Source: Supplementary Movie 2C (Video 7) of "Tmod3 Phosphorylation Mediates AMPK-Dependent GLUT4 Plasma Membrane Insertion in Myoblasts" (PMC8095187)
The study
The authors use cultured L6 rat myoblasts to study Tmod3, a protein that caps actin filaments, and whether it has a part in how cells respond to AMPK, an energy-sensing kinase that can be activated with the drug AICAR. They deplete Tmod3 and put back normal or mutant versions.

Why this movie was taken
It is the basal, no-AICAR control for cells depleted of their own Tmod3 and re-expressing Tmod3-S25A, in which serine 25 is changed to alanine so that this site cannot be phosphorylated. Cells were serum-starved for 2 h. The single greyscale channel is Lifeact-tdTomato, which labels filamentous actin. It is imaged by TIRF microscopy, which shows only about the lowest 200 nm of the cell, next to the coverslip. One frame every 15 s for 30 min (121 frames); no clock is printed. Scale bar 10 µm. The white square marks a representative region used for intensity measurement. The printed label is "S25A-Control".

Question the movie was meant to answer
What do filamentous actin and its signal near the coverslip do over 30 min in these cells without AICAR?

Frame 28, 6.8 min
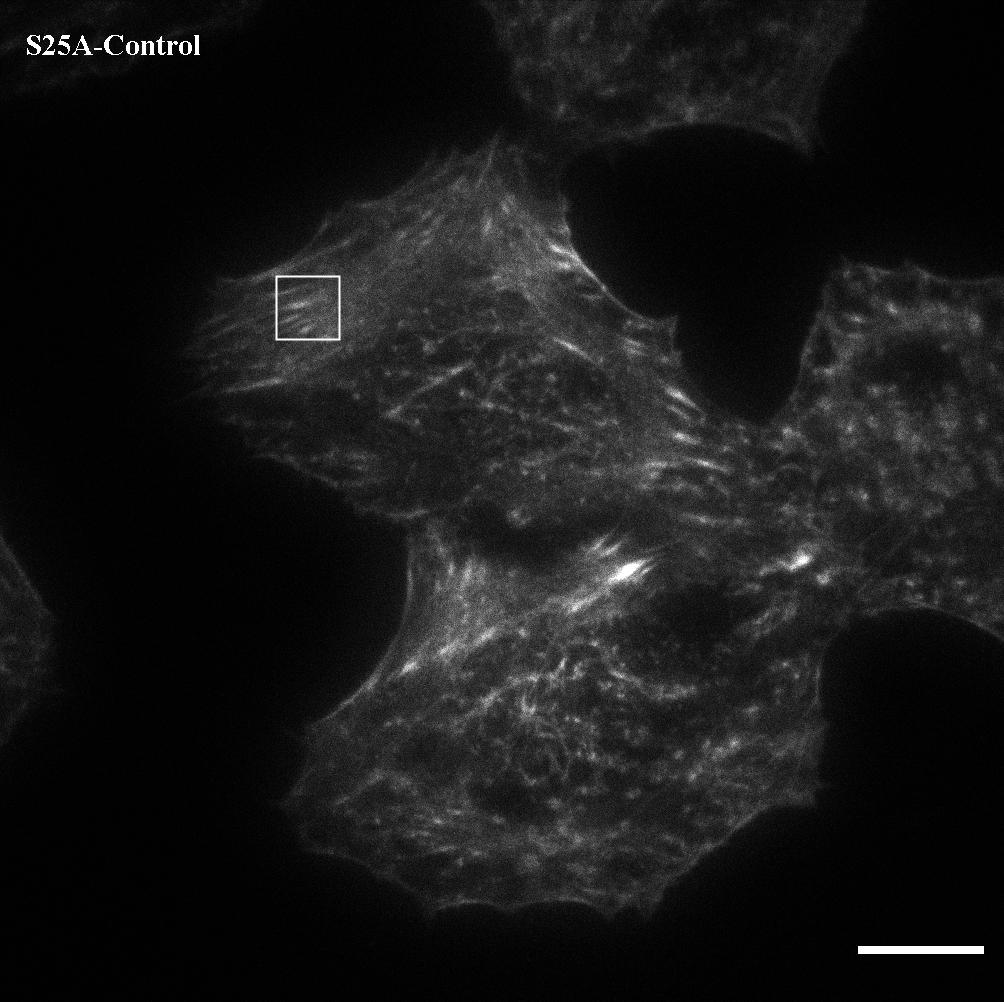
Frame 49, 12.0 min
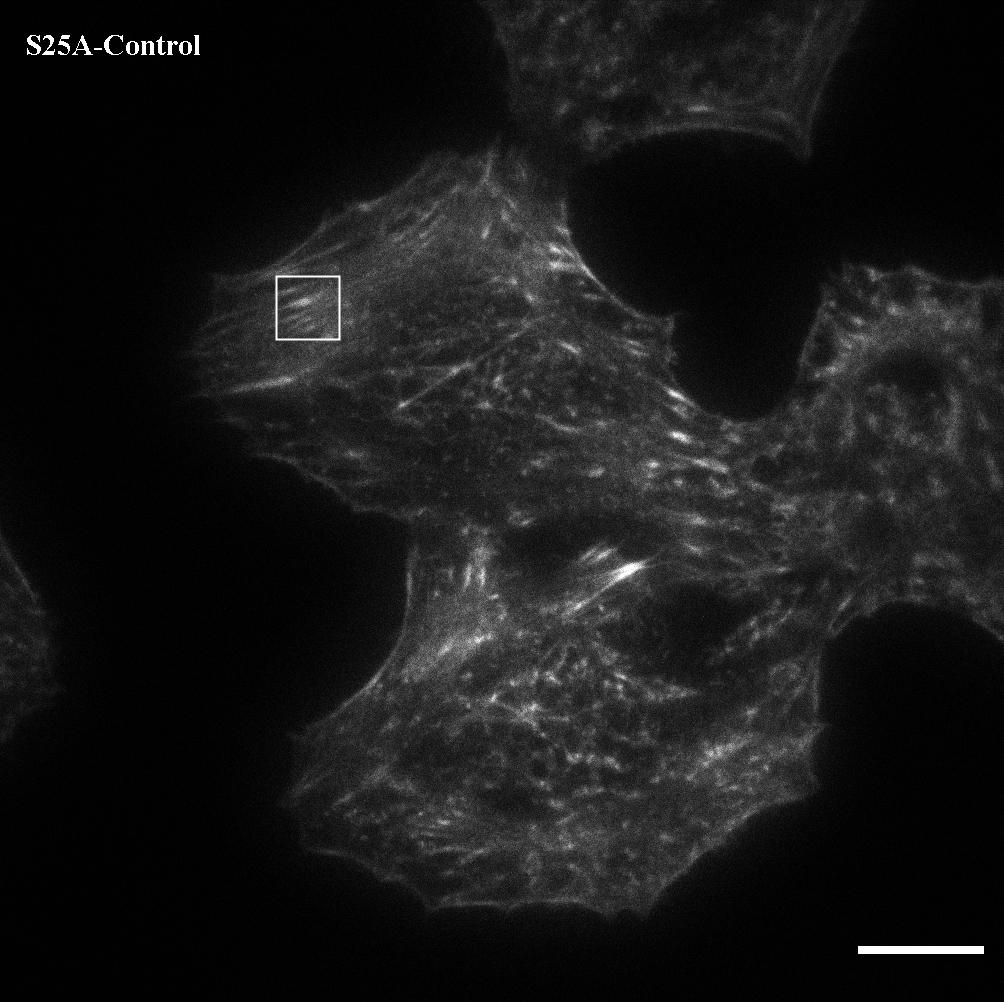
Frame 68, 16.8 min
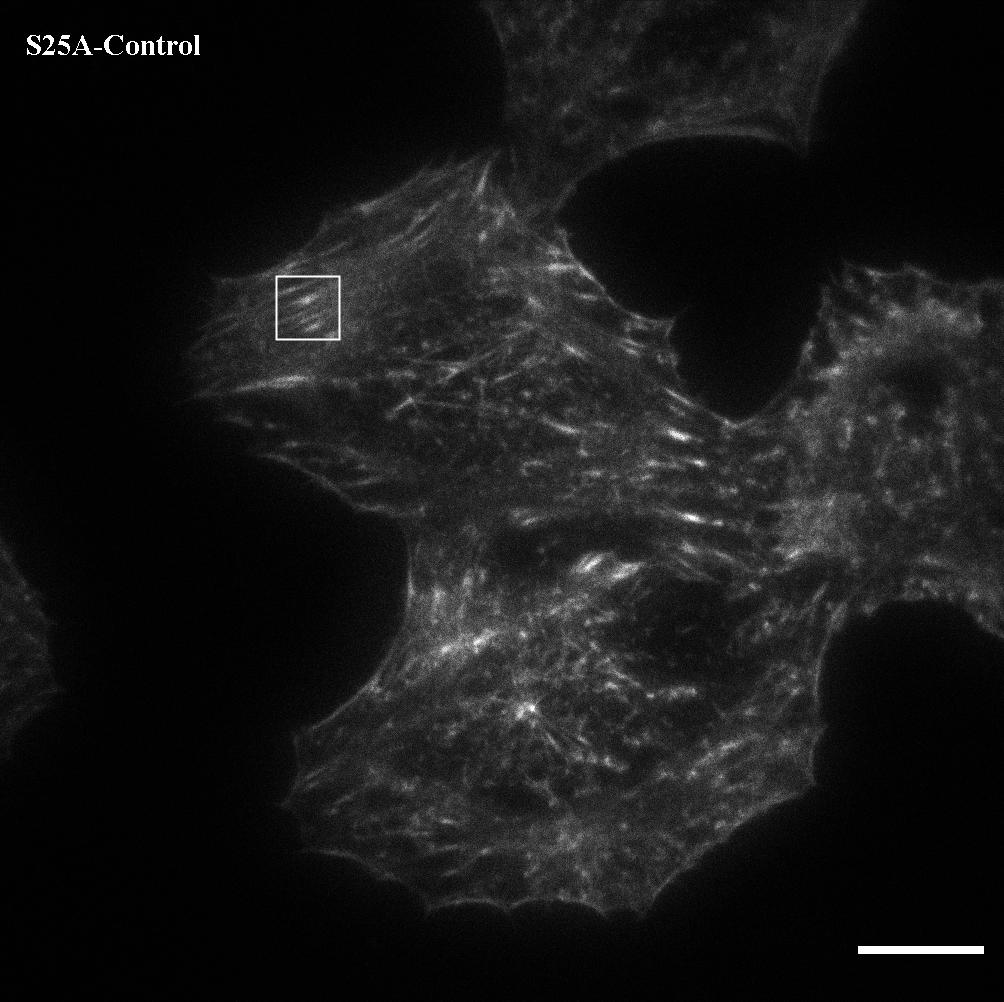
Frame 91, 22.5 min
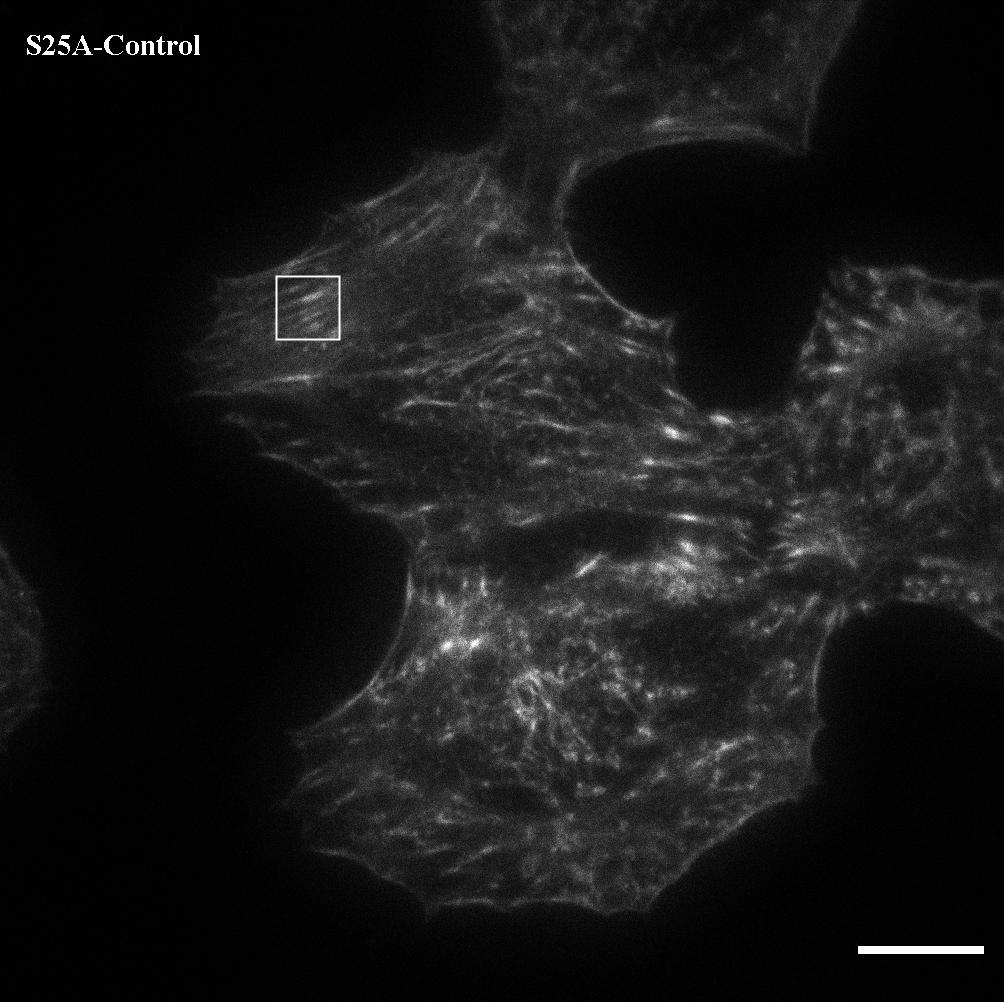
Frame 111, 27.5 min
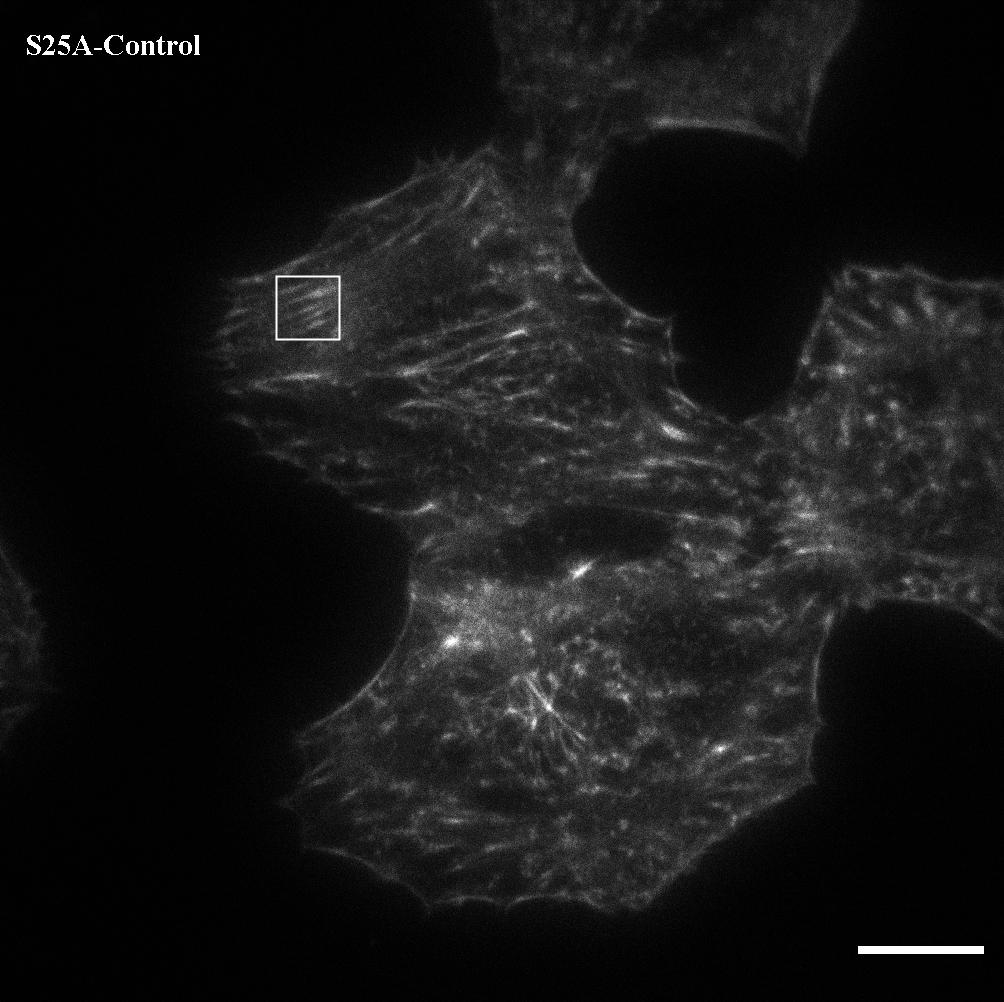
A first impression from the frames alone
The aster site is marked by a mesh vertex several minutes before the star forms, and alternates between mesh and star. The notes date the node from 10.5 min, but the close-ups show a small bright vertex at nearly the same place by about 4-6 min and again at 6.8-8.5 min. It becomes a star at about 16-18 min, relaxes to a looped, split mesh at 19-23 min, is a strong star again at about 25-29 min, and ends finer at 30 min. The site shifts by only about 1-1.5 µm. Repeated recovery at one site suggests lasting structure below the visible actin: a nucleator patch, a myosin cluster, a membrane feature or an attachment point. Contractile actin networks in other systems can switch between meshes and asters, so a balance between nucleation and myosin pulling is plausible. Lifeact cannot decide this.

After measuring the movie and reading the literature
One drifting actin hub centres both stars
In one cultured muscle precursor cell, an actin star that seemed to dissolve and reform at a fixed site was better described as one bright hub that drifted about a micrometre away from neighbouring hubs, dimmed, and brightened again.

This concerns one hub in one cell, and the claimed alternation of mesh and star did not pass its test. Radial order around the tracked hub does not fall in the 'mesh' phase; it rises from 0.41 to 0.60. That score is weak: it finds 37% of inserted stars and does not separate the first star from ordinary bright peaks. What does alternate, once, is brightness.

The first reader saw a vertex in the actin mesh at 4-8 min, a star at 16-18 min, a looser mesh at 19-23 min and a star again at 25-29 min. The structures are real. There are no duplicate frames and drift is below a pixel. Brightness and image sharpness correlate over the movie (r=0.64), but sharpness does not drop when the hub dims, so whole-field focus does not explain the dip.

Followed backwards with strict linking, the centre of the second star is the same peak as the centre of the first, in 63 of 63 frames from 28.5 to 13 min. It is not a fixed place. From about 16 to 22 min it glides 1.25 µm to the right at about 0.2 µm/min, then stops. Two neighbours that were already detectable beside the first star brighten as it leaves. What looked like a star dissolving into a mesh is better read as a hub moving off from its neighbours and dimming, with filaments still attached.

The early vertex is probably not the star's precursor. It lies 0.8-0.9 µm to the left and is still there at 11.75 min, when the star's hub is already beside it; it ends near where the later left neighbour can first be traced. A short unlinked gap leaves a merge possible. By eye and loose linking, the star hub appears at 9.5-10 min.

Long life needs no special organiser: 9 of 33 bright peaks in this cell lasted longer. Of five other movies opened, one (S25A+AICAR) had a ventral star, and it loosened without recovering; no link to Tmod3 can be drawn.

The source paper measures mean intensity and does not mention stars; Figure 5 and Supplementary Figure 5 do not show them. Moving, splitting and merging Lifeact nodes are known in NRK cells, and stars and asters in HeLa cells. New here is one longer example in a myoblast. Cause is untested: imaging Arp2/3, myosin II and a centrosome marker while a hub moves, with blebbistatin or CK-666, would test it.

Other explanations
1. Fixed hidden organiser that re-forms a star. For: the cluster stays within 2-3 µm, and the hub is nearly still after 22.5 min. Against: the centre moves 1.25 µm continuously, and the early vertex is probably another peak. About 0.1. A mobile organiser (myosin cluster, nucleator patch, centrosome) is not excluded and fits the main explanation.
2. True mesh-star phase alternation. For: one brightness dip, looser look at 19-23 min. Against: the hub never disappears and the radial score does not fall, though that score is insensitive. About 0.12.
3. Unconnected foci. Against, for the two stars: 63 of 63 frames linked within 3.2 px. Favoured for early vertex versus star hub, but a merge near f48-53 is possible. About 0.05 for the two stars.
4. Focus, drift, display or duplicates. Against: sub-pixel drift, no duplicates, no loss of sharpness in the dip. For: overall r=0.64 of brightness with sharpness; local height change of the membrane in the TIRF field could alter brightness. About 0.03 for the dip as a whole-field artefact.

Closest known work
PMC5708734 (opened), nearest for behaviour: Lifeact nodes in NRK cells link mesh filaments, move along the mesh, split and merge; blebbistatin stops them. Different: smaller nodes (under about 0.6 µm), tracked tens of seconds, drift about 0.01 µm/s against 0.22 µm/min here.
PMC5316839 (opened by passages), nearest for form: vortices, stars and asters in the basal cortex of live HeLa cells, stars about 5 µm across, Arp2/3-driven and not myosin-driven. In the passages read I saw no single star followed through dimming and recovery.
PMC4354152 (opened by passages): same assay with Tmod3 in adipocytes; mean intensity, no asters in the passages returned.
PMC6893363 and PMC6171965 (abstracts only): centrosomal F-actin asters in neurons; a model of forming and disassembling actin asters.
Left as new: one myoblast example of a hub followed for 15.5 min through star, drift with dimming, and star.

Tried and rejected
Structure-tensor radial score and polar spoke score did not separate the visible star from other peaks and carry no weight. Ridge score: 37% recovery of inserted stars, weak. Loose-tracker null: 46 of 81 peaks reach f23, so loose links are not evidence of identity. A check stopped with an error after its main tracks; checks gave no results and were redone in 23 and 39. Whole-field focus, drift and duplicates were rejected as the cause of the dip, although brightness and sharpness correlate overall (r=0.64).

